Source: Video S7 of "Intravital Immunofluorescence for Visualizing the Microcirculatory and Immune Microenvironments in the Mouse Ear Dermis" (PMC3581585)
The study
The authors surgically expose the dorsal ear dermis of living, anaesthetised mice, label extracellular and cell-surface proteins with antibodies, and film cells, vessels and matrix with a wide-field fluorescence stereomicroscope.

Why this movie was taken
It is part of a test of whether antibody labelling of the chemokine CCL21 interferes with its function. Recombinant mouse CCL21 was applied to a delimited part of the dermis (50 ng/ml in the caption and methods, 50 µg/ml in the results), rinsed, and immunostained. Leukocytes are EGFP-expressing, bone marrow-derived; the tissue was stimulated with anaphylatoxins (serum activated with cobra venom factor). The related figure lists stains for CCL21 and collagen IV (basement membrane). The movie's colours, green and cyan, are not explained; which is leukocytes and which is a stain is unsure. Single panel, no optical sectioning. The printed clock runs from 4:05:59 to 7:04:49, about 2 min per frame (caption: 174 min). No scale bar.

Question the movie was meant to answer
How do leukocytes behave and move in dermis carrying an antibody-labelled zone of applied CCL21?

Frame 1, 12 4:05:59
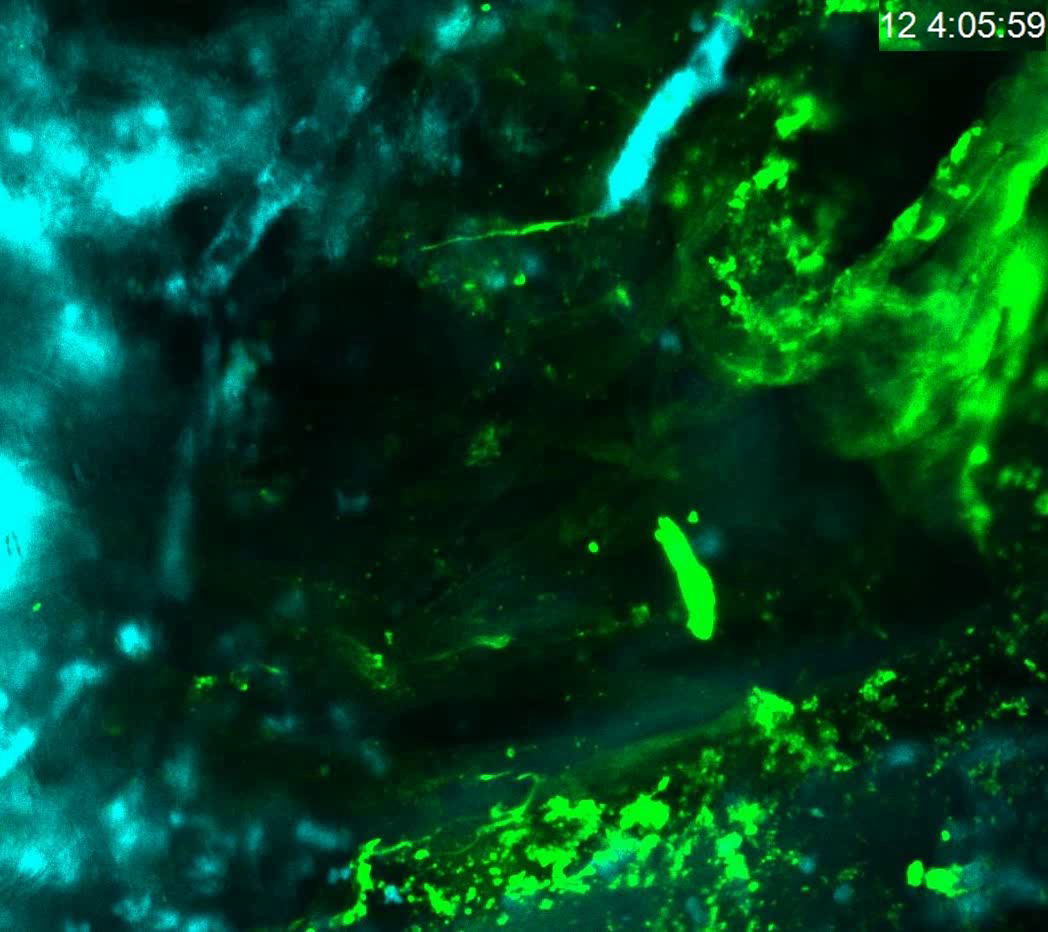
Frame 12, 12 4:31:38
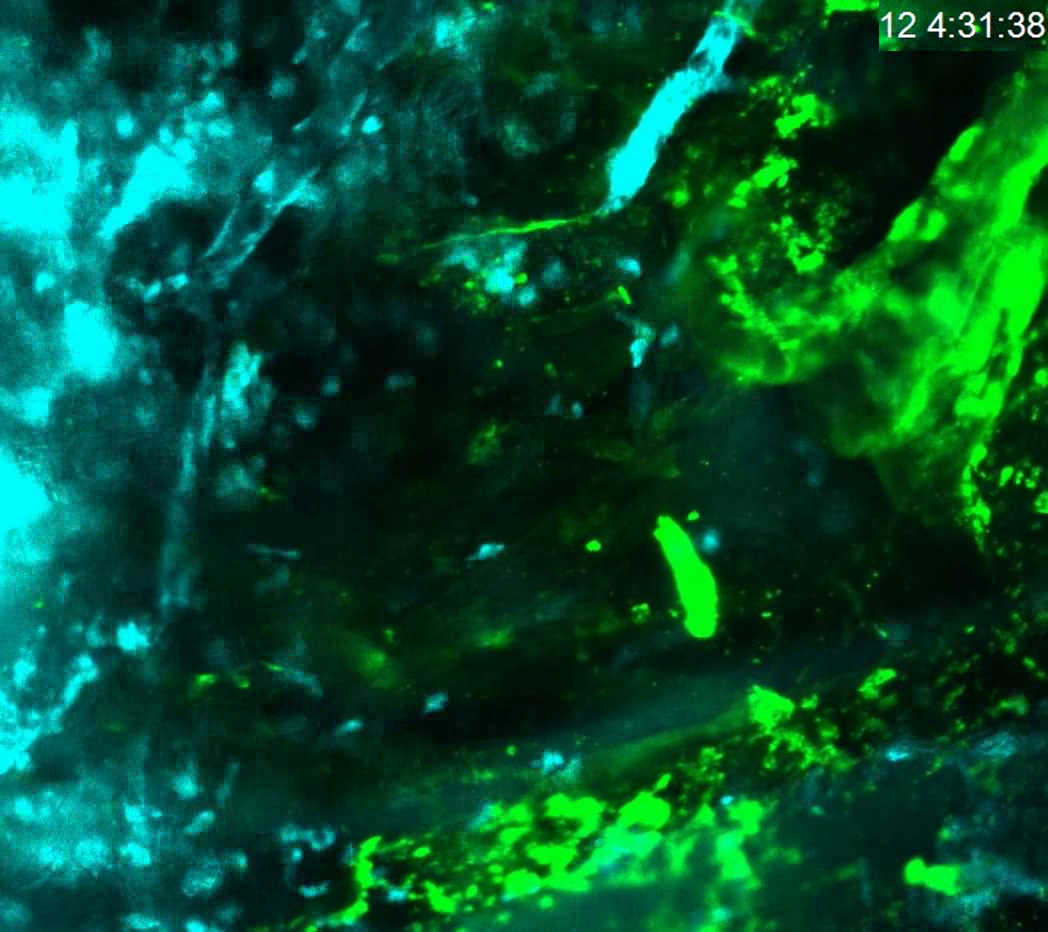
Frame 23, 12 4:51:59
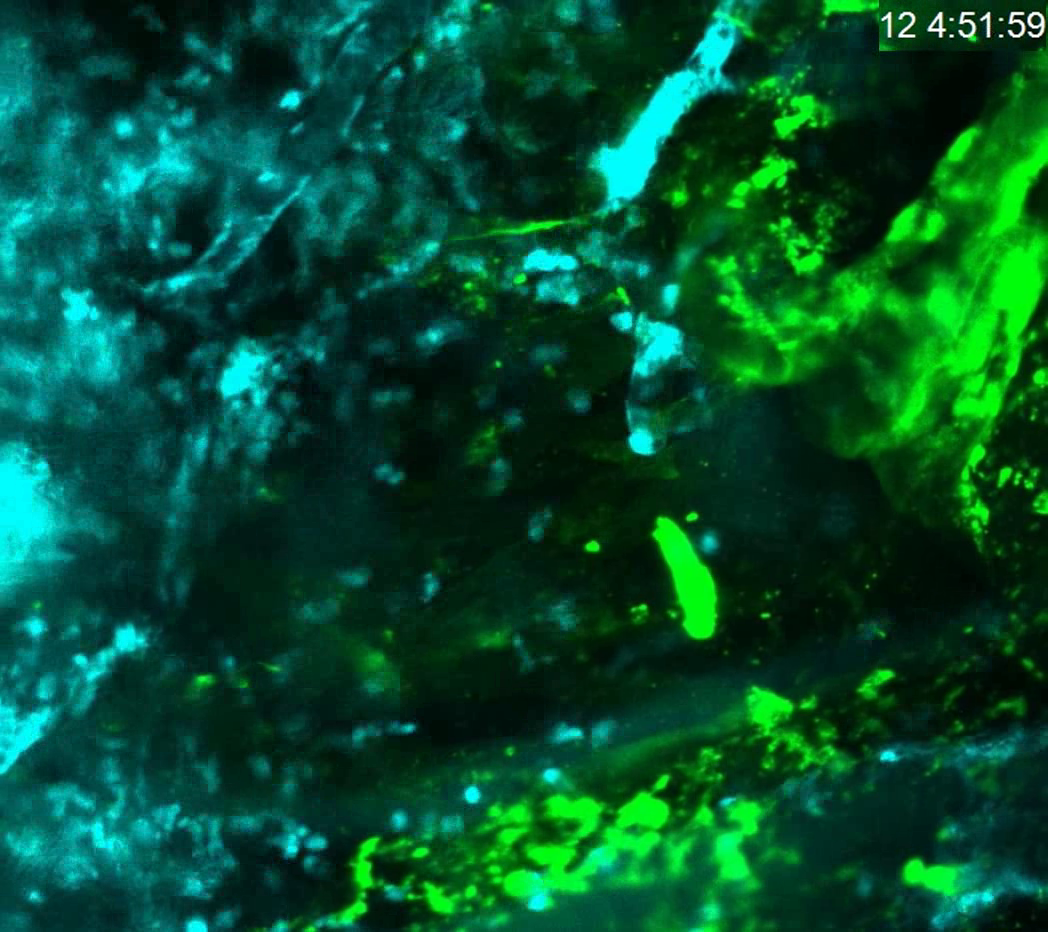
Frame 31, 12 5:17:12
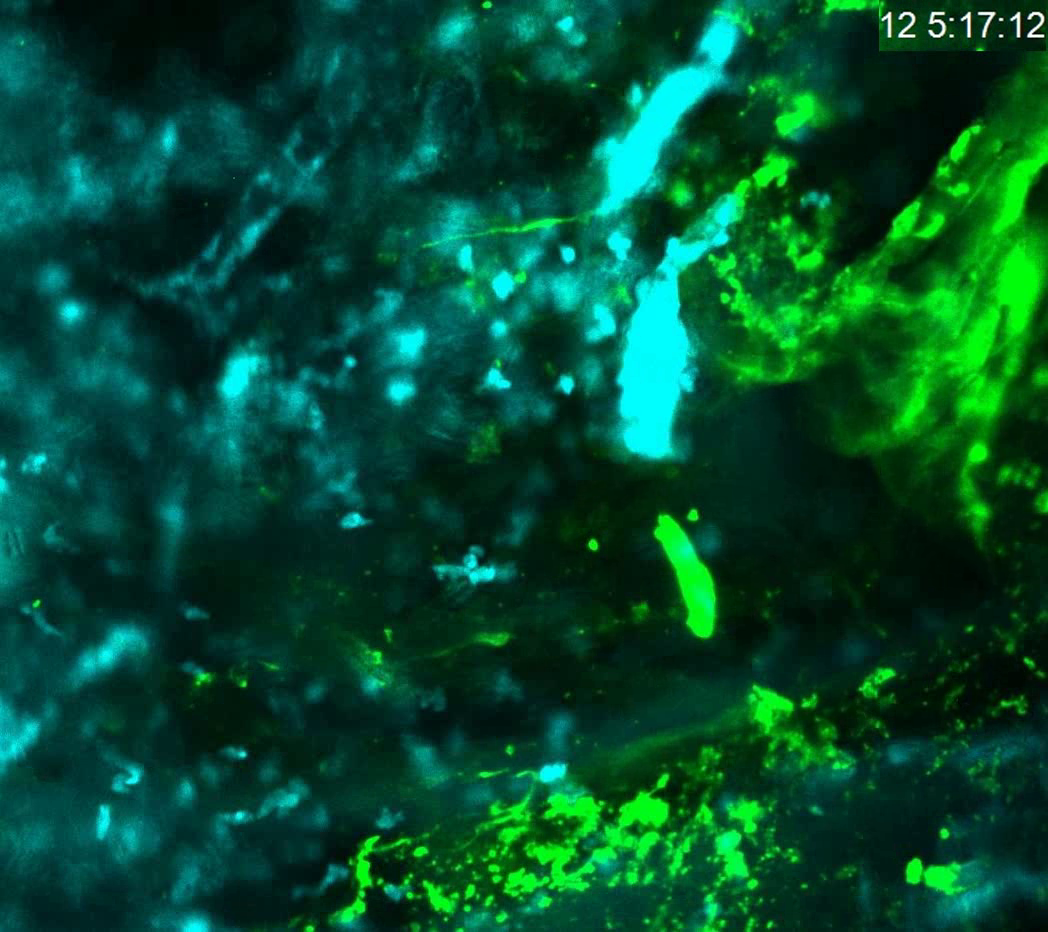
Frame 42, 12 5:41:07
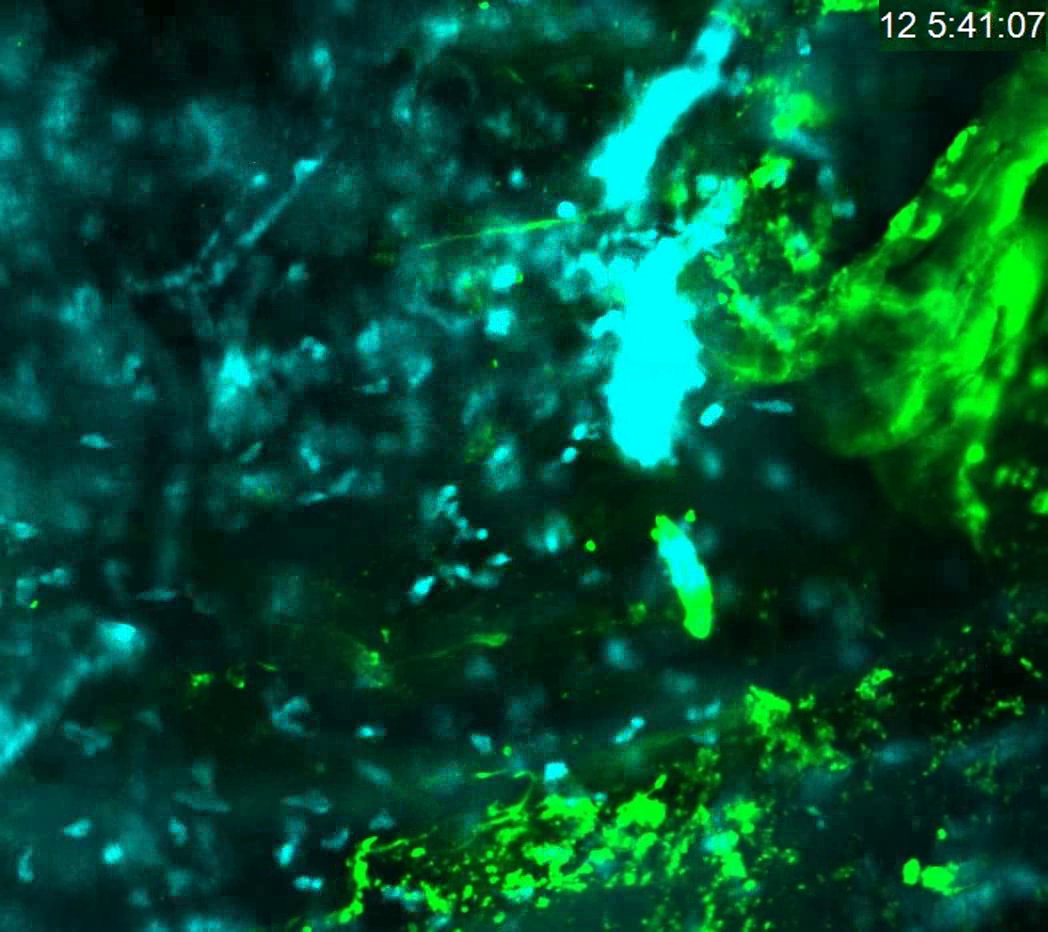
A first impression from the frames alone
A large leukocyte aggregate starts on one short blunt tube, first as a hollow outline, and later outgrows it. Frames: a few bodies and a faint tubular haze appear by frame 6. Cells outline the tube's sides around a darker interior in frames 16 to 26, mostly fill it by frame 28, saturate it by frame 31, and spread beyond it with lobes by frame 33. The background names no structure that should attract cells here. Established elsewhere: neutrophils swarm at sites of damage or cell death through LTB4 relay. Inference: the tube is a point source, such as a damaged vessel end, a blind lymphatic tip or a follicle sheath, and recruitment then becomes self-amplifying. Cells may instead be packing into a lumen until it overflows.

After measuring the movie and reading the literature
Immune cells pack a short tube, then overflow
In one field of inflamed mouse ear skin, immune cells filled one short tube-shaped site that stained only weakly for the applied attractant, and the mass then spread well beyond it; what the tube is and what drew the cells there are untested.

What cannot be told from this movie comes first: it has no depth information, no vessel stain and no cell-type marker, so the tube's identity, whether cells are inside it, and what attracts them are untested. The one mechanistic test available, cell movement toward the tube, did not support sustained directed inflow.

The event itself is real, and it is one event in one field. The paper's figure identifies green as antibody-labelled CCL21 and cyan as EGFP leukocytes. No mass is present at the start, and its seed has the shape of a short blunt tube with an oblique neck. Isolated cells and a faint haze appear there by frame 6. Half the tube window is bright by frame 27 (54 min) and 94% by frame 33 (80 min). Lasting fill comes first at the two ends (frame 22), then the middle (28) and neck (29), and much later in tissue to the left (60) and right (76).

The first reader's hollow outline is overstated. Until frame 21 cells sit at the two ends with a glow along the left edge; a rim round a dark centre is clear only in frames 26-28. The jump at frame 29 coincides with a 6.6 min gap and probable refocus, but gradual filling precedes it.

A vessel segment is my likeliest identity for the tube: the neck is continuous with it, and S8 has similar cyan-filled segments. A follicle or cut vessel end remains possible. Growth resembles swarming in outline, but bias toward the tube is weak before frame 28, not specific afterwards, and near zero or negative close to the mass while it grows.

The authors attribute the gathering to applied CCL21. Several measurements agree: the mass lies at the edge of the applied zone, the CCL21-bright bar becomes the second-largest new mass, nearby cells move toward that bar, and the least-stained pixels gain least. Others disagree with stain density alone: the tube is dim, fills well before the bar, and gain does not keep rising with stain. Unlabelled chemokine and distance from the cell source could explain this, so I do not claim CCL21 is excluded.

Fig. 5c already shows the aggregate; the tube-first order is not described. None of five other movies formed a comparable mass. Swarms and follicle clusters are known. I rate this a new case of a known kind, of modest interest. Confocal stacks with CD31, LYVE-1, keratin and Ly6G would settle the tube.

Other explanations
(1) Attraction to applied CCL21 (the authors' reading), about 30% as main cause. For: the mass lies at the edge of the applied zone beside strong deposits (Fig. 5c); the CCL21-bright bar becomes the second-largest new mass (5,246 px), and cells 80-160 px from it move toward it in frames 33-52 (0.181 +/- 0.047, 186 steps); pixels with least green gain least (41, against 70, 64, 46 and 49 in rising green classes); high dose drew the mass and low-dose S8 did not form one. Against stain density alone: the tube is dim in green (23, against a bar maximum of 249); the brightest two classes gain less than the middle two; in frames 27-29 gains are 17, 21, 13, 5 and 3. The bar fills lastingly at frames 50-59, against 22-28 for the tube, but it may simply lie further from the cell source. The large right deposit shows no clear late approach; the lower one is negative in frames 33-52 at 160-260 px (-0.155 +/- 0.049) and weakly positive in frames 53-88 at 260-400 px (0.055 +/- 0.020). Saturated display and soluble chemokine keep this open. (2) Hair follicle or sheath: shape fits, and neutrophils cluster at follicles in contact dermatitis, at 18 h and with a keratinocyte marker; about 15%. (3) Damaged or cut vessel end seeding a swarm: fits surgery; overlaps the best explanation; no damage marker. (4) Focus artefact or pre-existing out-of-focus mass: may exaggerate frame 29, but filling from frame 11 to 27 precedes it while sharpness falls; under 10%. (5) Cells and tube at different depths: not excluded.

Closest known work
Nearest: PMC3581585 (opened; source): the same event pictured in Fig. 5c and read as CCL21 attraction. Left as new: the order of filling (tube first, overflow later) and its start on a weakly stained site, in one event. PMC7372224 (opened in passages): neutrophil swarms form dense clusters at wound cores through LTB4 and calcium alarm signals; same kind of cluster growth, but zebrafish, known wound, identified cells. PMC11971313 (opened in passages): neutrophils move to hair follicles and cluster within 3 h in mouse contact dermatitis; similar time scale, different stimulus, follicle identified. Abstract openings only: PMC5347029 (neutrophils enter and crawl in lymphatics, inflamed cremaster), PMC6440485 (dendritic and T cells cluster in ear lymphatic capillaries), PMC9672103 and PMC6513908 (neutrophil extravasation hotspots at venules). PMC3879961 (Lammermann 2013) could not be opened; known only by its title in a reference list.

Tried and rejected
Drift as a cause: rejected through frame 33. Gain change at frame 29: background unchanged, but refocus likely. Two-sided hollow rim from frame 16: not supported; the same test does find the rim visible in frames 26-28, though inconsistently (0 slabs in frame 25). Late directed inflow to the tube: not found, and near the tube slightly negative; nearest-neighbour linking in a crowded field had no known positive case, so the null is weak. My first statement that the strongest deposits gather few cells: withdrawn, because the bright bar forms the second-largest new mass. S8 shows no relation between green and cyan gain (21, 18, 19, 20). A check returned no output; a check stopped on memory after the S7, S8 and S11 results and its blob test was rerun in a check.

